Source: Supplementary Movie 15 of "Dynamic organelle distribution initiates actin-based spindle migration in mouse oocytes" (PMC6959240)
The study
The authors film mouse oocytes maturing in culture and use injected mRNAs, siRNA, optogenetics and a mathematical model to study how the first meiotic spindle is moved, and what actin and the surrounding organelles have to do with it.

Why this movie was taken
It belongs to a set comparing control oocytes with oocytes in which mitochondrial dynamics or transport is perturbed. The file itself carries no treatment label; from the movie numbering and text order this should be an oocyte injected with mRNA for the myosin Vb tail, a dominant-negative fragment of an actin-based motor implicated in organelle motility. Green: mitochondria. Magenta: chromosomes. The spindle itself is not labelled. The white circle is not explained; it probably marks the oocyte outline. Single panel, confocal time-lapse. The printed clock runs from 00:00 to 02:00, most likely hours:minutes, over 41 frames (about 3 min apart). No scale bar is shown.

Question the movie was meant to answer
How are mitochondria distributed in this oocyte over time, and does the position of the chromosomes change?

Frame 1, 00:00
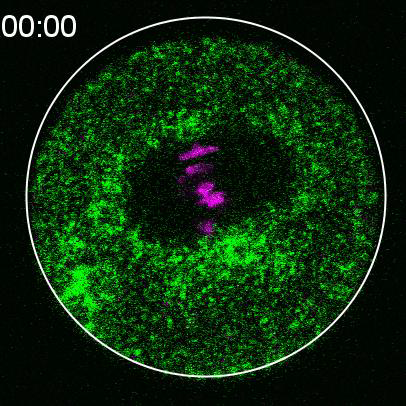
A mouse oocyte in meiosis I has to divide very unequally, keeping nearly all its cytoplasm and casting half its chromosome set into a small polar body. With no centrioles, its spindle assembles near the middle of the cell, and in normal oocytes it then migrates along its long axis to the cortex. That movement depends on a cytoplasmic actin network nucleated by formin-2 and Spire, with myosin activity also implicated. Mitochondria commonly gather around the spindle, where they supply ATP and may also transmit or resist force. The myosin Vb tail, presumably expressed here, should compete with the full-length motor for cargo, which also includes Rab11 vesicles that help drive actin dynamics, so any effect need not act through mitochondria alone.

At the start, the spindle is probably assembled and still central. The chromosomes form a loose row across the middle of an elongated, mitochondria-poor zone, as expected for bivalents near a metaphase plate, with the unlabelled spindle lying crosswise to them. Mitochondria fill the surrounding cytoplasm out toward the cortex, with denser patches beside the spindle zone and one near the cortex, but no continuous tight shell. One frame cannot say whether this spread results from the tail or whether the spindle will move.

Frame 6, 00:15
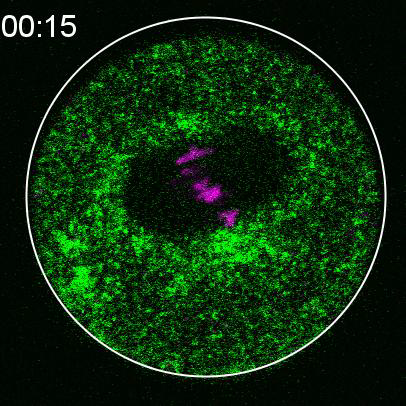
One bivalent is sliding along the spindle while the spindle itself stays put. The outermost bivalent, next to the dense mitochondrial patch, starts on one pole's side of the line of its neighbours, crosses that line at about 00:09 to 00:12 and is clearly on the other side by 00:15. The central group and the opposite end bivalent barely move along the axis, and the mitochondria-poor zone keeps its angle, so this is not rotation of the whole spindle. Kinetochore microtubules probably pull it along the axis. Because it passes the line instead of stopping there, overshoot or unstable attachment fits at least as well as simple late alignment. It varies in brightness, so it is probably also moving through the focal plane. Nothing separates, so anaphase has not begun.

Mitochondria keep the same broad spread and still border the zone, which stays near the cell centre. The patch beside the outer bivalent persists, while the cortical cluster loses its trailing part and becomes more compact, so local rearrangement continues whether or not the myosin Vb tail is acting. Normal migration usually takes hours, so fifteen minutes without net displacement does not yet show a block.

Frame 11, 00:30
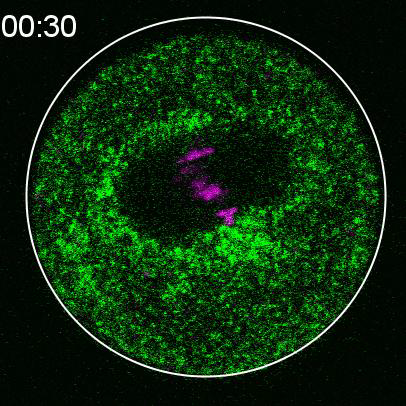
The spindle is holding its bivalents in place near the middle of the oocyte. The sideways shift of the outer bivalent has stopped: it changes outline slightly beside the dense mitochondrial patch but no longer travels. The bivalent at the opposite end of the row stays stretched along the long axis of the spindle zone, the shape expected when homologous kinetochores are pulled toward opposite poles while chiasmata hold the pair together. The fainter bivalents vary in brightness without lasting displacement, and nothing separates.

Mitochondria still fill the cytoplasm and border the zone, a little more evenly than before along parts of its edge. The large patch by the outer bivalent persists, whereas the compact cluster near the cortex fades, partly recovers, then looks looser by 00:30. It may be dispersing or drifting out of focus. Either way, this remodelling occurs without net spindle movement, and half an hour is still too short to call a block.

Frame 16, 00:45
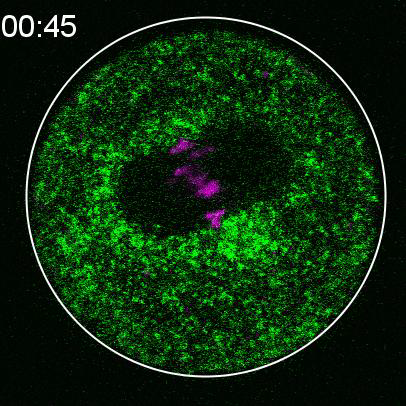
A bivalent is reversing its course inside a spindle that has not left the middle of the oocyte. From about 00:33 the outer bivalent beside the dense mitochondrial patch slides back along the spindle axis, opposite to its first move, and is level with the brightest central bivalent by 00:36 to 00:45. The central bivalent does not move and the zone keeps its orientation, so the force acts on this bivalent alone. A return stroke after an overshoot suggests oscillation, as when the pull of kinetochore microtubules toward the two poles is not yet evenly balanced, although it also brings the bivalent back toward alignment.

At the opposite end, another bivalent emerges beside the stretched one, which dims; they have probably exchanged focus through a small roll or tilt. Fainter bivalents between this end and the centre now lie farther toward one pole, by real movement or because others have entered the plane. With no two sets moving apart, this is not anaphase.

Mitochondria stay spread through the cytoplasm. The patch beside the outer bivalent persists, while the looser cluster near the cortex blends into its surroundings. The mitochondria-poor zone has become about a tenth narrower since 00:00 without shortening, as mitochondria close in on its flanks or the plane shifts slightly. No polarised accumulation accompanies a spindle move.

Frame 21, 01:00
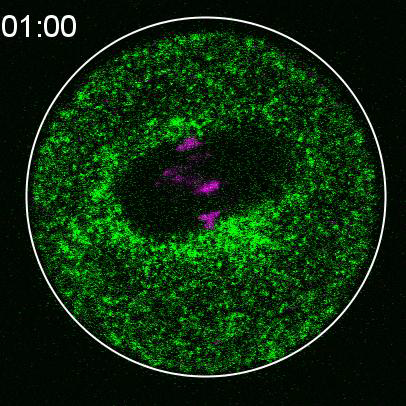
The spindle keeps shifting single bivalents out of line as well as into it, while staying near the middle of the oocyte. The bivalent beside the mitochondrial patch stays roughly level with the central one until about 00:54, then slides past it, so that by 01:00 it lies again on the pole side where it began. The newly visible end bivalent makes a small step the other way by 00:48 and then holds. The brightest central bivalent hardly moves. Staggered, opposite steps fit individual kinetochore–microtubule adjustments better than one rigid spindle rotation, although a tilt through the focal plane could contribute. The fainter bivalents now sit clearly off the line toward one pole, farther than the faint members of the row did at the start, so alignment in this plane looks worse, not better. No two chromosome sets are separating.

Mitochondria rearrange more clearly. The compact patch loosens from about 00:54 and extends into a fuller band along that flank of the spindle zone, by local spreading or by organelles entering the focal plane; their density next to this flank rises slightly rather than falling. They can therefore still redistribute around the spindle even if myosin Vb is inhibited, perhaps along microtubules. After an hour, neither the zone nor the chromosomes have made net progress toward the cortex.

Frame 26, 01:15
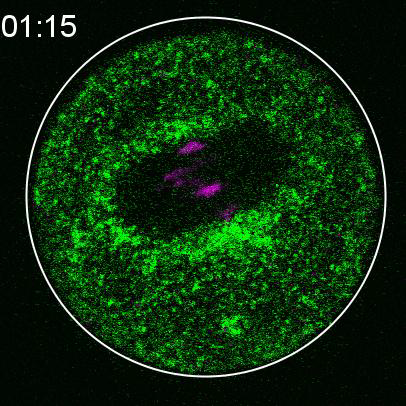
A single bivalent reverses again, while the spindle carries none of its chromosomes to the cortex. The end bivalent beside the densest mitochondrial band slides along the spindle axis from 01:00, crosses the line through the brightest central bivalent at about 01:06, and by 01:15 lies on the far side. It has now gone to and fro through the line within 75 minutes, each traverse covering up to about a sixth of the length of the mitochondria-poor zone. The central and opposite end bivalents barely move meanwhile. That is oscillation of one bivalent and not steady congression, probably from microtubule forces at its kinetochores that are unbalanced or being remade. It also shrinks and dims, most likely tilting or leaving the focal plane, so part of the path could be movement in depth. The fainter bivalents still lie toward one pole, with no sign of homologues separating.

Mitochondria condense again along that flank, so the loosening at 01:00 was temporary. A separate cluster between the spindle and the cortex, still faint at 01:00, becomes compact by 01:12 to 01:15, by local aggregation or entry into focus. So mitochondria remain mobile or clump locally even if myosin Vb is inhibited, but their uneven distribution accompanies no net spindle displacement after 75 minutes.

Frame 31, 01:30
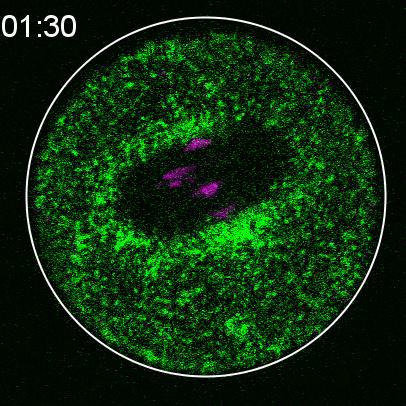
The spindle still holds its bivalents near the middle of the oocyte, with only small adjustments along its axis. The end bivalent away from the densest mitochondrial band edges toward one pole until about 01:21, then holds. The one beside that band steps the opposite way around 01:24, part of the way back to the line, and by 01:27 it is brighter and stretched along the axis, so its earlier dimming was probably tilt or focus rather than lasting change. That shape fits tension from both poles on a still-joined homologue pair. The fainter bivalents come into clearer focus at 01:24 and stay visible to 01:30. They form a distinct group of axially stretched bodies off the main line toward one pole, so alignment still looks incomplete, and no two sets separate.

Mitochondria keep their dense flank band and are thickening along the opposite flank too. The cluster between spindle and cortex remains through 01:30, opening slightly into a ring-like clump. Ninety minutes without net migration makes a stalled spindle more plausible, though not proven without knowing the meiotic stage or a matched control.

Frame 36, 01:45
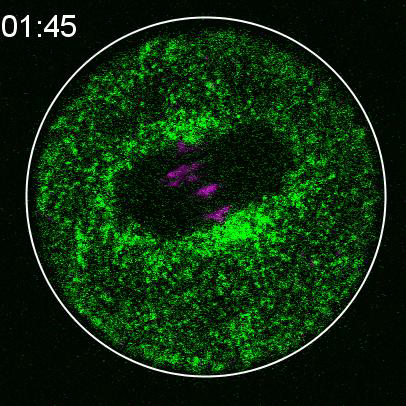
The spindle is still adjusting individual bivalents without moving toward the cortex. The end bivalent away from the densest mitochondrial band drifts along the spindle axis toward the side of the fainter group by 01:36. At 01:39 it dims and is replaced by two faint spots, one farther along that way and one nearer its old place. It has therefore either slid while tilting, or sunk so that different parts of it, or a neighbour, show in the plane; the movie cannot decide. The brightest central bivalent stays put, so this is not rotation of the whole spindle. The bivalent beside the densest band stays close to the line of the central one, its wide swings over for now; it fades at 01:39 and returns, which is a focus change. Nothing separates.

Mitochondria thicken into a compact patch beside the bivalent that dimmed, while the opposite dense band persists. The cluster toward the cortex breaks into separate granules, and smaller clumps near one pole spread out by 01:45. Mitochondria therefore still redistribute locally, possibly with some drift through focus, without a matching shift of the spindle zone.

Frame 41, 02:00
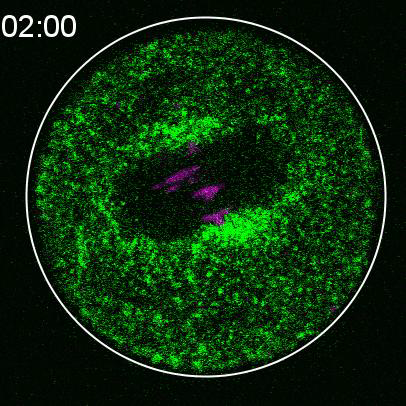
The spindle ends two hours still in the middle of the oocyte, with its bivalents under tension but not separating. At the end where two faint spots replaced a bivalent at 01:39, one spot is lost after 01:51 and the other, nearer the bivalent's old place, remains to 02:00. That fits material moving through the focal plane and gives no good evidence of a return movement. The bivalent beside the densest mitochondrial band is now level with the central one and stays so, its earlier swings damped. The fainter group forms a longer streak along the axis, mostly by 01:51, probably several overlapping bivalents stretched toward opposite poles while still joined, but still displaced toward one pole.

Mitochondria lose the loose cluster toward the cortex by 01:51, while those beside both flanks reach about twice the density of the distant cytoplasm, up from about 1.6 and 1.2 times at the start. The mitochondria-poor zone has narrowed by about a fifth since 00:00 without shortening, so mitochondria have closed in beside the chromosomes, or the spindle has slimmed, or the plane has shifted. One pole side stays moderately enriched and the other hardly at all. Without a much larger mass behind one pole, net force might be too small to move the spindle, but that is a guess. The lack of migration fits myosin Vb inhibition, though this oocyte alone cannot establish the cause.

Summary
In mouse meiosis I, an acentrosomal spindle holds paired homologues under tension while forces from cytoplasmic actin and its motors normally carry it to the cortex for a very unequal division. In this oocyte, presumably expressing the myosin Vb tail, single bivalents move but the spindle does not travel. From 00:00 they form a loose row across an elongated, mitochondria-poor zone that probably contains the spindle. The outer bivalent beside the dense mitochondrial patch crosses the line of its neighbours by 00:15, slides back from about 00:33 until it lies on its original side at 01:00, crosses again by 01:15, then settles level with the central one by about 01:42. The central bivalent stays put. A fainter group lies clearly off the row toward one pole by 01:00 and appears as an axial streak by 02:00. No two sets separate. Mitochondria fill the cytoplasm throughout, with transient clusters away from the spindle. Beside it they build up along both flanks, while the zone narrows by about a fifth without shortening.

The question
The movie answers this clearly for this oocyte in this plane, but only partly as a test of treatment. Mitochondria remain spread from near the cortex to the spindle zone: the outer cytoplasm stays about as rich as the cell average throughout. In three neighbouring movies of the set, also without labels, it holds only about a sixth to a half of the average, because mitochondria gather in a shell or clumps around the spindle. Spread mitochondria need not be abnormal, since published control oocytes show an even distribution plus accumulation at the spindle periphery (PMC11095938). Next to the spindle, density rises from 1.6 and 1.2 times the distant cytoplasm on the two flanks at 00:00 to about 2 on both at 02:00. One pole side is also enriched, 1.4 to 1.7 times, but declines after about 01:10, and the other stays near 1. Individual bivalents change position, but the chromosomes as a group shift by less than a twentieth of the cell radius. One neighbouring movie shows a shift of about a third of the radius in the same time, so such a move would have been seen in this plane. The absence of migration fits myosin Vb inhibition but does not prove it. The treatment is inferred and the stage unknown; published spindles reach the cortex over about 1.5 to 3 hours (PMC11095938, PMC6168559), so two hours may precede migration; and movement in depth would be missed.

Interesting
1. Mitochondria build up along both spindle flanks, most clearly from 01:00 to 02:00, as the zone narrows. Microtubule motors might gather them there, or the spindle might slim and let them in. I am fairly sure of the pattern in this plane, unsure of the cause. Three-dimensional imaging with labelled microtubules, plus dynein or kinesin-1 inhibition, would test it.

2. One bivalent swings to and fro along the axis while its neighbour stays still, and others remain off the row toward one pole. This could be ordinary prometaphase, when many first attachments are corrected by Aurora B/C (PMC3220673), or impaired alignment, perhaps through altered spindle actin. Oscillation is usually stronger in the inner part of the equator (PMC12457643), yet this bivalent sits at the end of the visible row. The swing is well supported in this plane; confidence in any cause is low. Kinetochore tracking in staged control and tail-expressing oocytes, followed through anaphase, would separate these.

3. A mitochondrial cluster away from the spindle forms at about 00:57, opens into a ring-like clump and is gone by 01:51. Local clustering may not need myosin Vb, but focal drift is possible; confidence is low. Volumetric tracking of photoconverted mitochondria, with and without actin or microtubule disruption, would test this.

